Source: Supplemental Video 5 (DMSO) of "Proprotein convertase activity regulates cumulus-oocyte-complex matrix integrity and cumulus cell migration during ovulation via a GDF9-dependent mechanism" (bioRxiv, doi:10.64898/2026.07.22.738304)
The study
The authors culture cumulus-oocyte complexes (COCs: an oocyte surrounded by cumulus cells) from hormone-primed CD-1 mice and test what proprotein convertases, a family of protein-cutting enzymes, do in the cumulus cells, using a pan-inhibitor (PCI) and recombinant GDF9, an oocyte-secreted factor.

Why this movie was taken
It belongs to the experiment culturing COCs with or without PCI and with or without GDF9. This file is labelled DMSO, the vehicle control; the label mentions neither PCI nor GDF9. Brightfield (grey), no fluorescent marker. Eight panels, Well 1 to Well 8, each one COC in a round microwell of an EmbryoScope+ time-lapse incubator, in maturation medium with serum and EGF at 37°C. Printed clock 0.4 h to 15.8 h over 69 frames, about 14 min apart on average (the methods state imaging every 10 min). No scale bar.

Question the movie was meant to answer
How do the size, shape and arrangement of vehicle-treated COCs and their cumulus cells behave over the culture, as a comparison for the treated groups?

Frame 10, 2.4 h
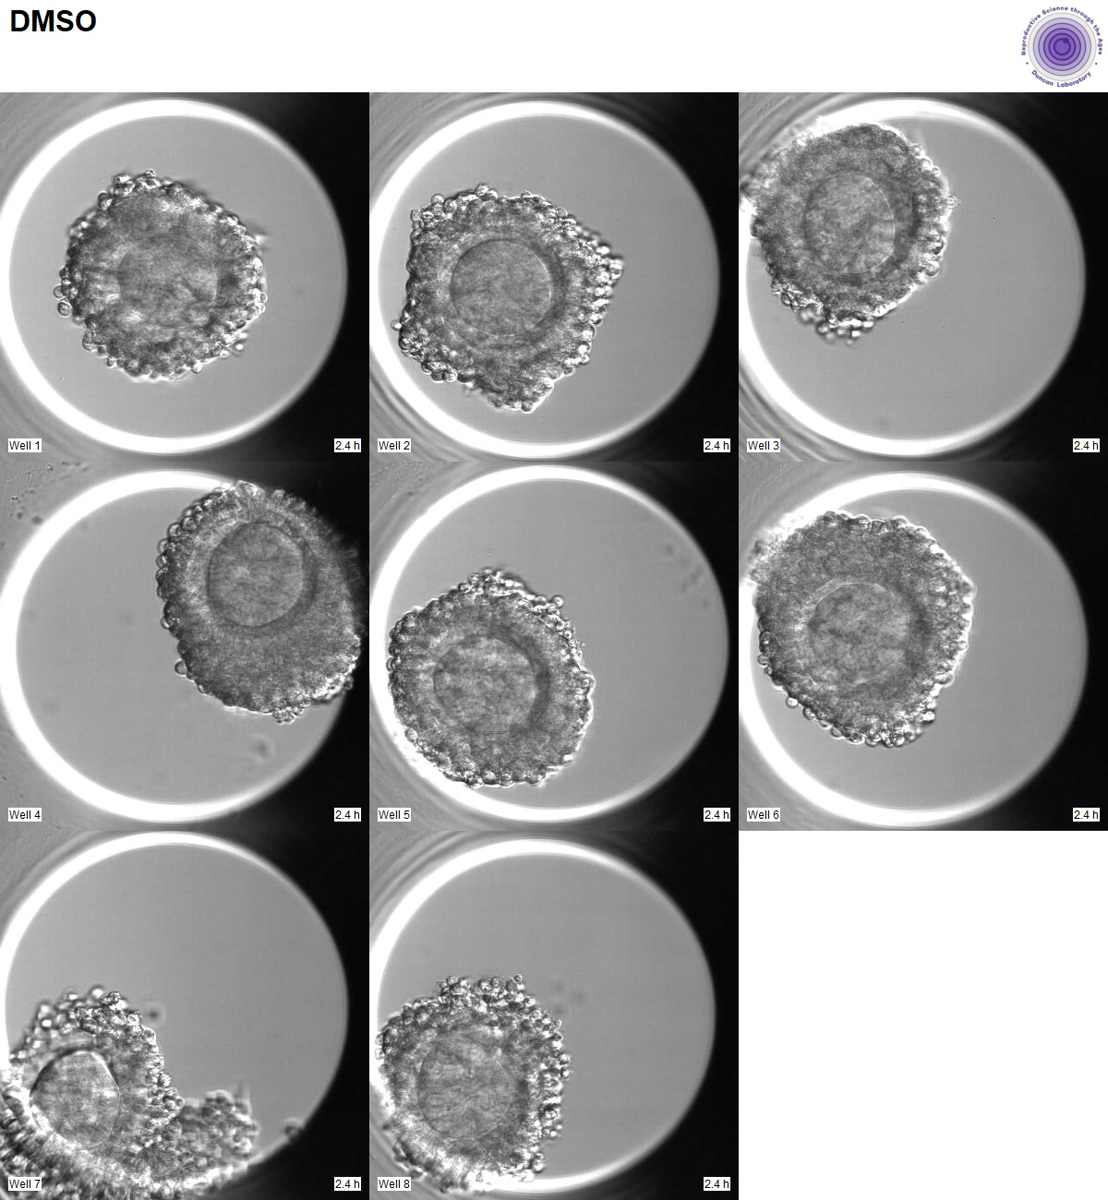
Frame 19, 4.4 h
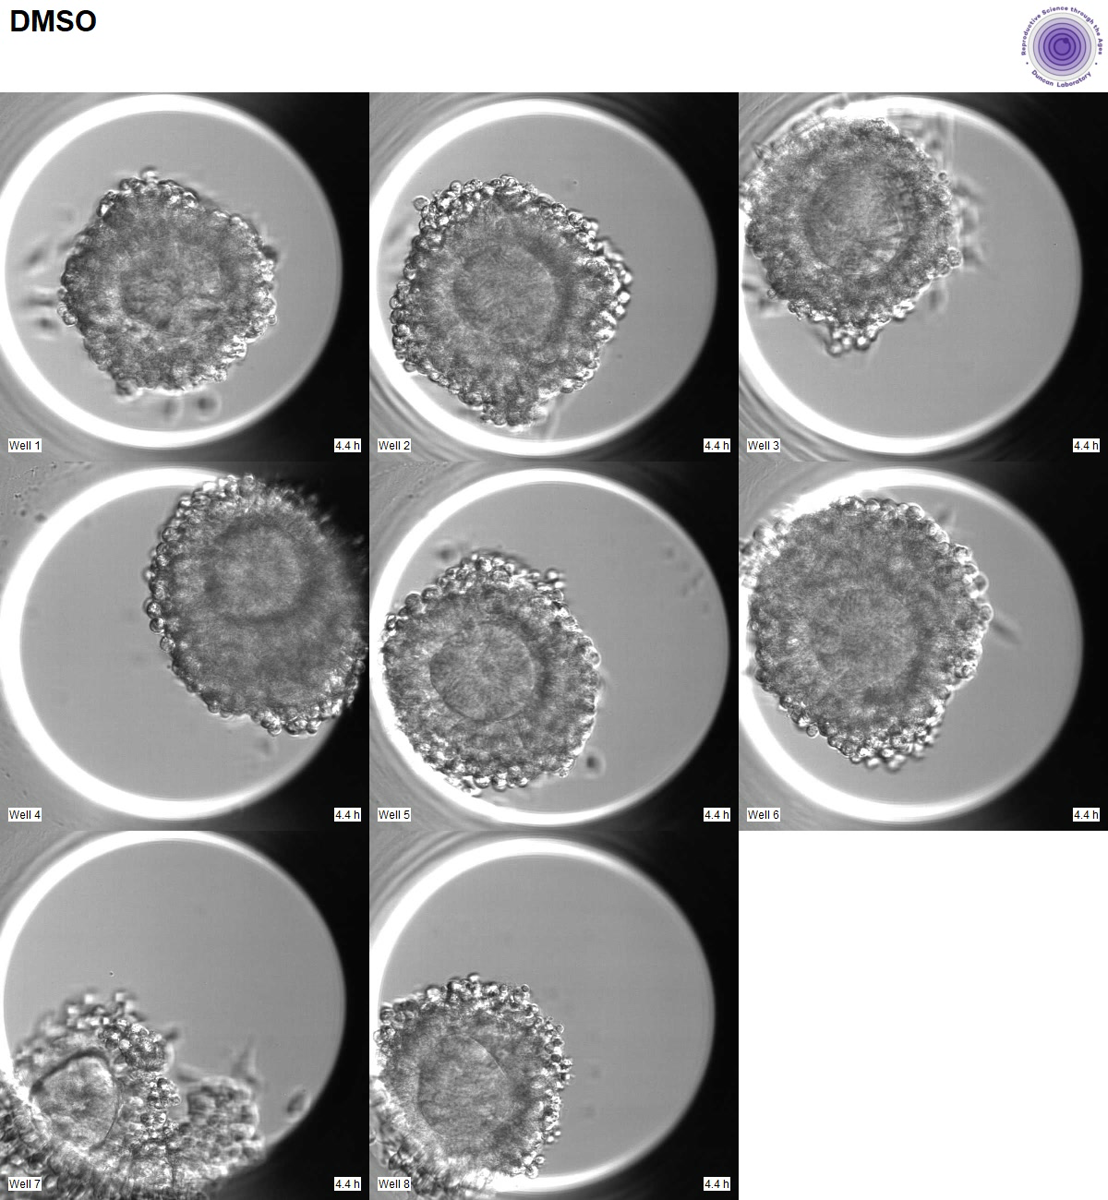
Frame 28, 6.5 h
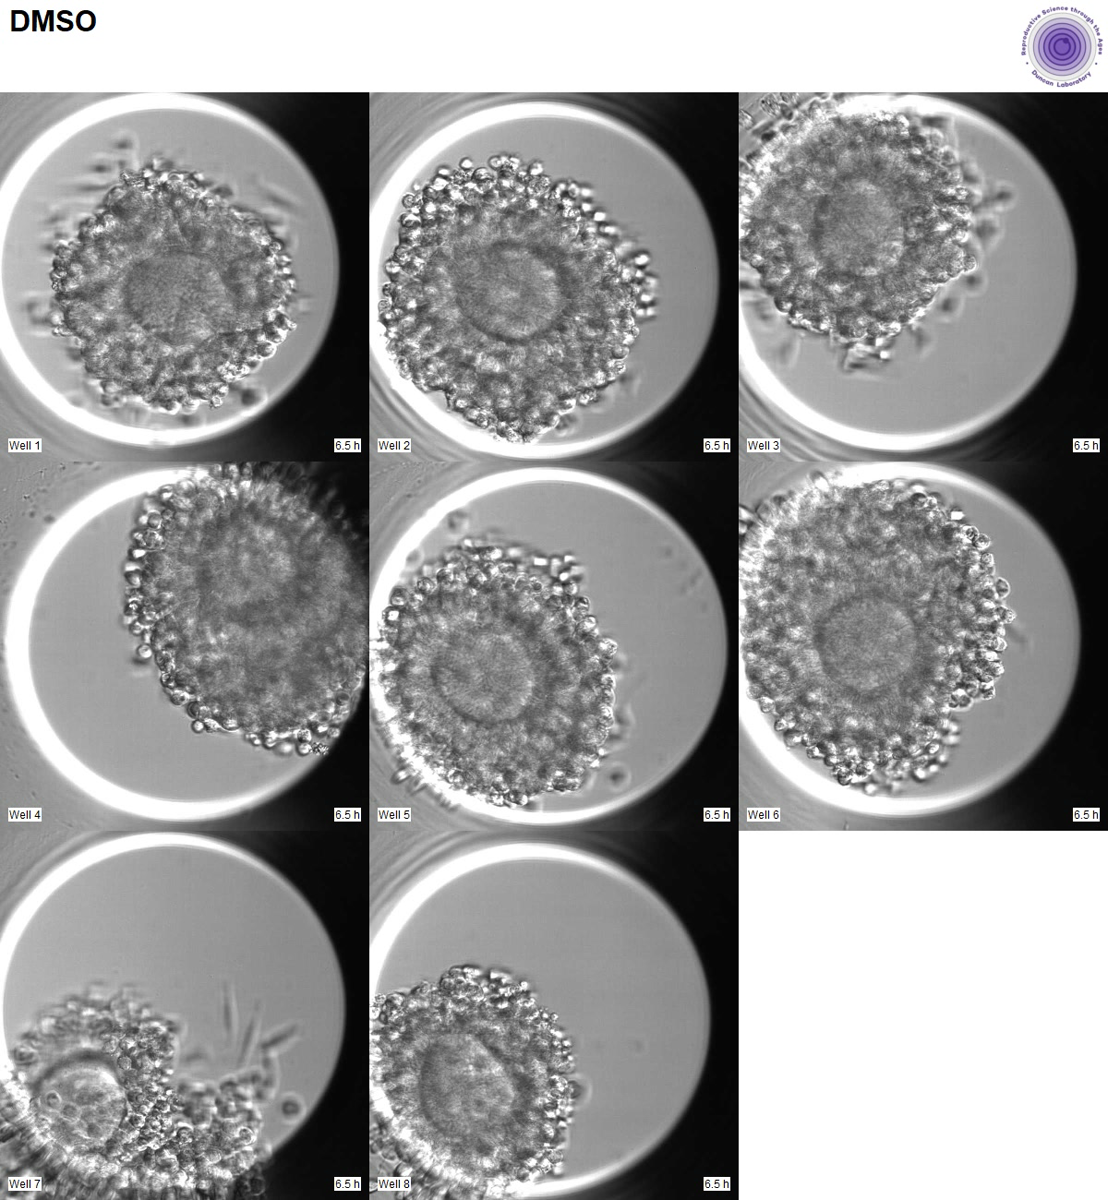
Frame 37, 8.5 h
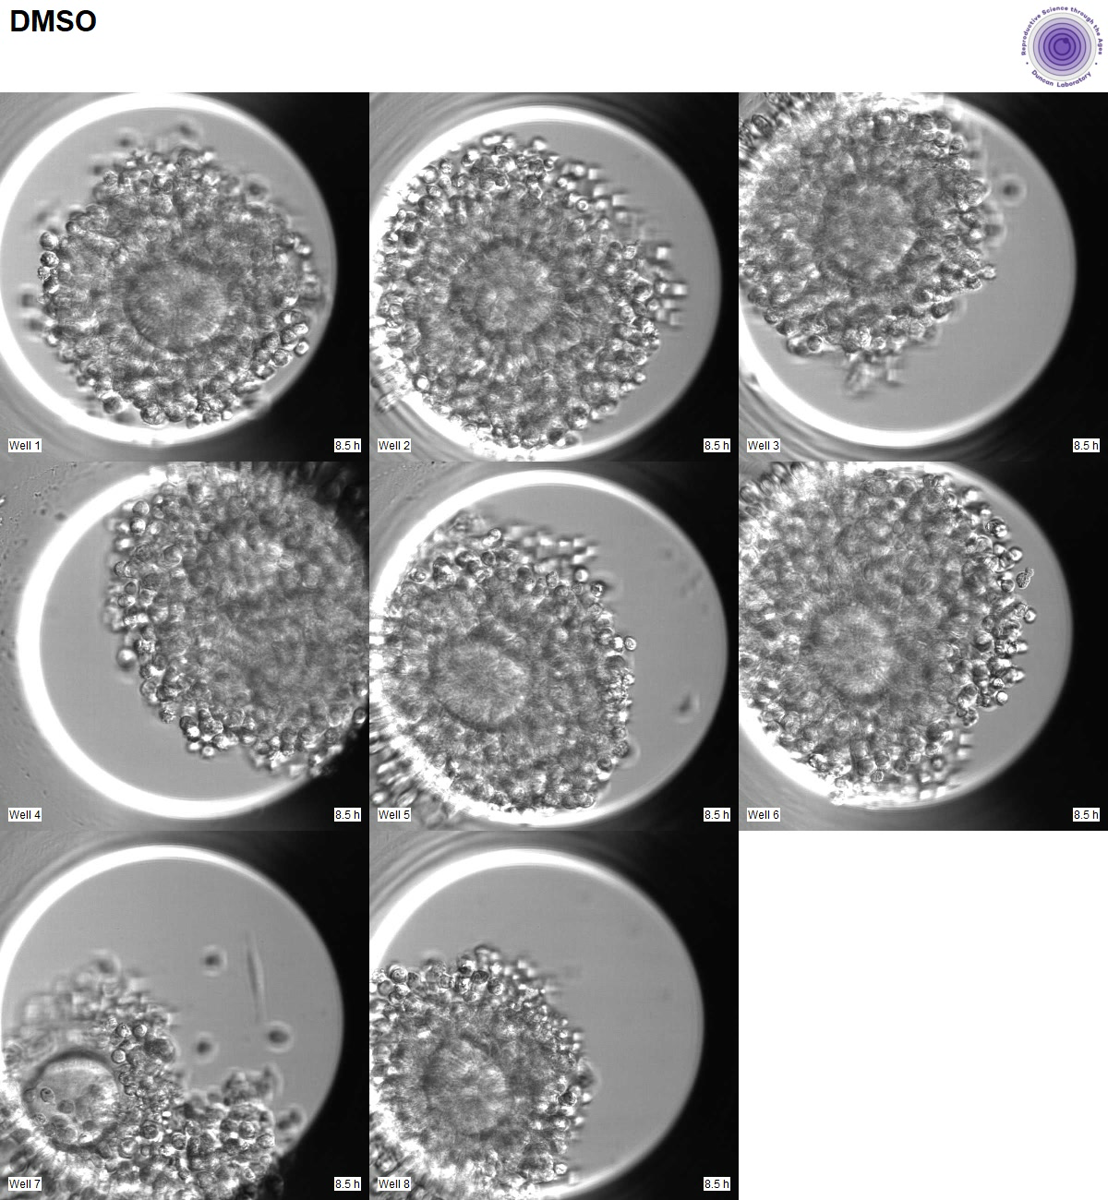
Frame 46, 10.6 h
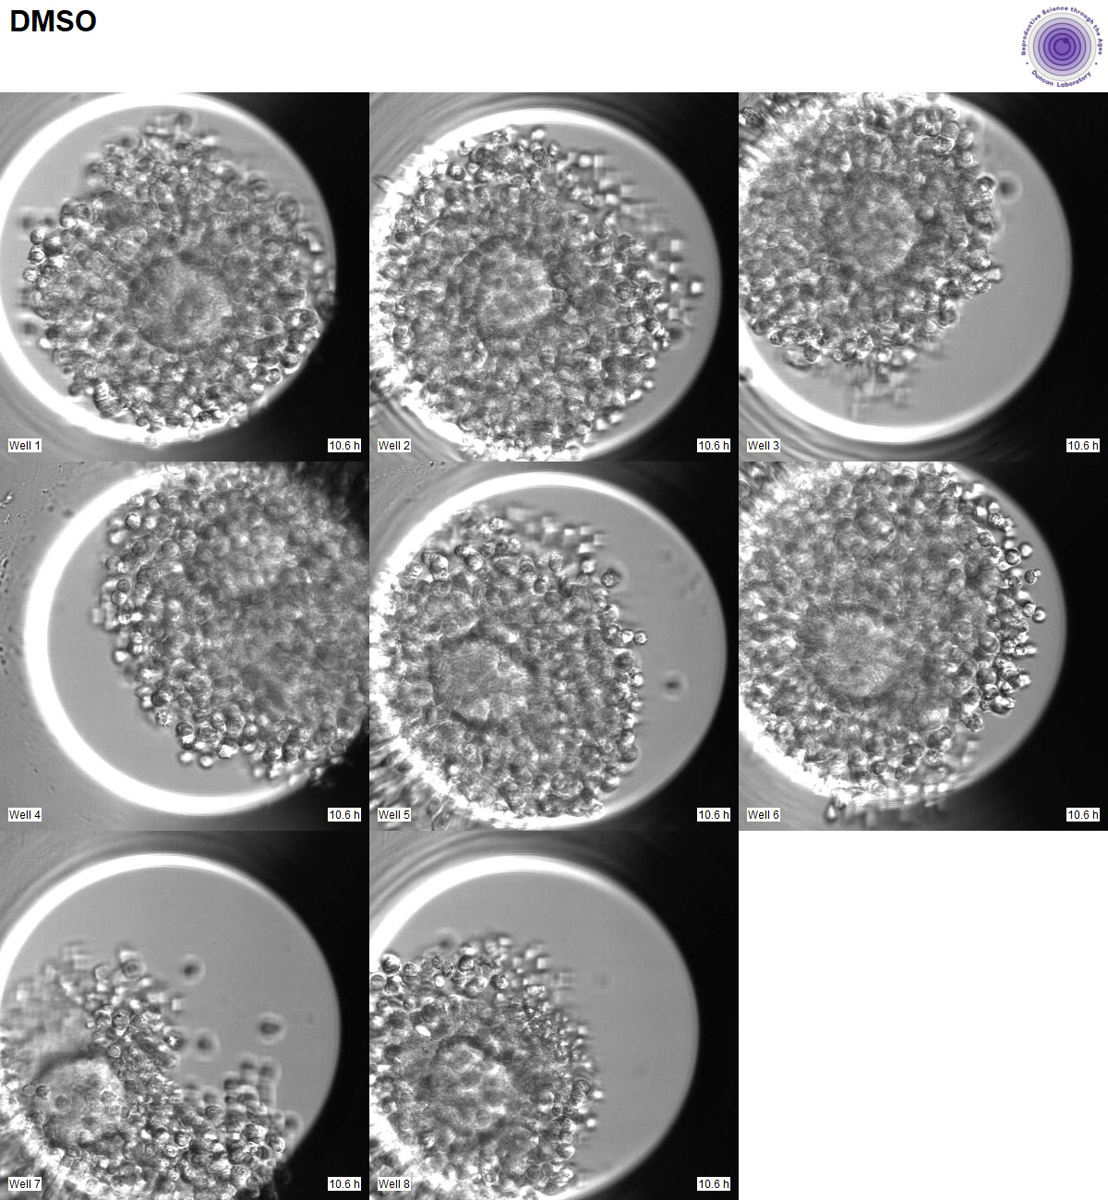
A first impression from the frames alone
Cumulus outgrowth opens and closes in a shared time window across separate wells. Seen: elongated cells or processes appear beside Well 3 at about 2.8 h and Well 1 at about 3.1 h. Single crawlers then appear beside Well 6 (about 4.2 h) and Well 4 (about 5.1 h), and more spread from the Well 7 sheet. Most round up or are overtaken by the rim by about 7.6 h; the last long spindle, in Well 7, is gone by 9.0 h. The wells hold separate complexes that differ in size, looseness and swelling, yet the window is similar. Established: cumulus complexes are reported to become transiently adhesive and migratory after an ovulatory stimulus. Inference: time since stimulation, rather than local crowding or contact with the swelling rim, may time the loss of grip. Well 7's free spindles support this because they retract in open space.

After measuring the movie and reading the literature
Cumulus cells crawl out early, round up unevenly
In 7 of 8 control wells a few helper cells around the mouse egg crawl onto the dish floor, mostly from about 3 to 5 hours, but the seven free cells that could be timed rounded up anywhere from about 5 to 12 hours, and other control movies show stretched cells to the end, so no shared closing time is shown.

The claim of a shared closing time came out against. Seven free floor cells could be timed. Five are in one vehicle well, Well 7, at 6.5 to 9.0 h. The other two, in the DMSO+GDF9 movie, rounded at about 5.3 h in Well 11 and between 11.5 and 12.0 h in Well 16. Two wells of the same movie thus differ by more than six hours.

Other controls disagree further. In Video 1 Control, elongated floor cells are present at 0.1 h and some remain at 12.7-14.6 h; debris in those wells prevents a count. In the Video 4 control, outgrowth appears between 0.7 and 2.4 h and spread cells are still plentiful at 14 h (Fig 6B). Sup Fig 1 prints control floor cells, some elongated-looking, up to 16 h. A PCI well also holds a thin cell past 9 h.

What is real is the opening. Cells or processes reach beyond the margin in 7 of 8 vehicle wells, mostly between 2.6 and 5.1 h. Well 1 has a faint process at 1.9 h, and Well 8 shows none. Outgrowth occurs in all five other movies opened.

Also seen: all seven timed cells rounded on open floor, so the swelling rim is not needed. They were chosen for being visible there, so they cannot show that the rim never matters; elsewhere it plainly overtakes cells.

My explanation is early attachment followed by individual release, easier where grip is poor. Cause is untested. Video 4 used glass-bottom chambers and the others EmbryoSlide microwells, which suits a surface effect, but Video 1 used microwells too and kept stretched cells. Death of some shed cells is open: control complexes are over 90% alive at 16 h (Fig 1I), but floor cells were not scored.

The paper already plots a related course: directed motion of tracked nuclei peaks near 2.5 h, holds to about 8 h, then becomes confined. Fig 7, the figure for this experiment, shows only end points. Transient, surface-dependent adhesion around ovulation is described in PMC10628455, citing Akison 2012, which I did not open. What remains new is small: seven cells from three wells letting go in open space at 5-12 h.

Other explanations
1) Time since stimulation sets release (first reader), about 15%. For: 5 of 7 timed cells at 6.5-9.0 h. Against: all 5 from one well; 5.3 h and 11.5-12.0 h within one movie; persistence in Video 1 and Video 4 controls. The decisive test (shift EGF) is not available.
2) Rim arrival as sole cause, about 10%. For: Wells 1, 4, 6 and GDF9 Wells 10, 12, 15 are overtaken. Against: 7 of 7 timed cells rounded in open floor. That sample was chosen because it was in the open, so it shows rim contact is unnecessary, not that it never acts.
3) Death of shed cells, about 10%. For: rounded cells mostly stay still. Against: 1 of 5 Well 7 cells elongates mildly again; paper's live/dead assay shows over 90% live cumulus cells in control at 16 h (Fig 1I), but in whole complexes, n=2, not floor cells. Undecided.
4) Mitosis or focus change, under 5%: no division noticed after rounding, and spread and round cells share the same frame.

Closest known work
Nearest opened: PMC13419792, the source preprint (opened through its DOI). Same: early directed motion to about 8 h then loss of it; spread outgrowth is printed in Fig 6B and Sup Fig 1. Differs: no timing of free floor cells.
PMC10628455 (Emery 2023; passages opened): says, citing Akison 2012, that COC adhesion and migration are induced by the LH surge, peak at ovulation and fall rapidly after; granulosa cells flatten on serum or fibronectin and are round on albumin. Same: transient, surface-dependent adhesion. Differs: peak around ovulation, granulosa cells for shape. Akison 2012 was not found in search and not opened.
PMC10652338 and PMC5805282: abstracts only.
Left as new: only that single floor cells in open space can release at 5-12 h in culture, 7 cells.

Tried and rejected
First segmentation of Well 7 merged with the well edge and gave cells in only 4 of 69 frames; discarded. Second worked for separated cells only; unreliable in the small Video 1 panels, which also hold elongated debris, so those were judged by eye and no cell count is given. Synchrony statistics, rim-arrival time against rounding per well, and expansion speed against rounding were not done: only 3 wells offer timed free cells. PCI Well 3: process at 4.4 h, one cell round by 6.2 h, a thin elongated cell still seen at frames 36-42 (about 8-9.4 h), later shapes blurred; many cells fill the floor by frame 68. PCI+GDF9 Wells 12 and 13 show almost no outgrowth and Well 15 spreads at 4.4-7 h. No treatment effect is claimed. EGF shift, hyaluronan block, actin label, death dye on floor cells: cannot be run here.

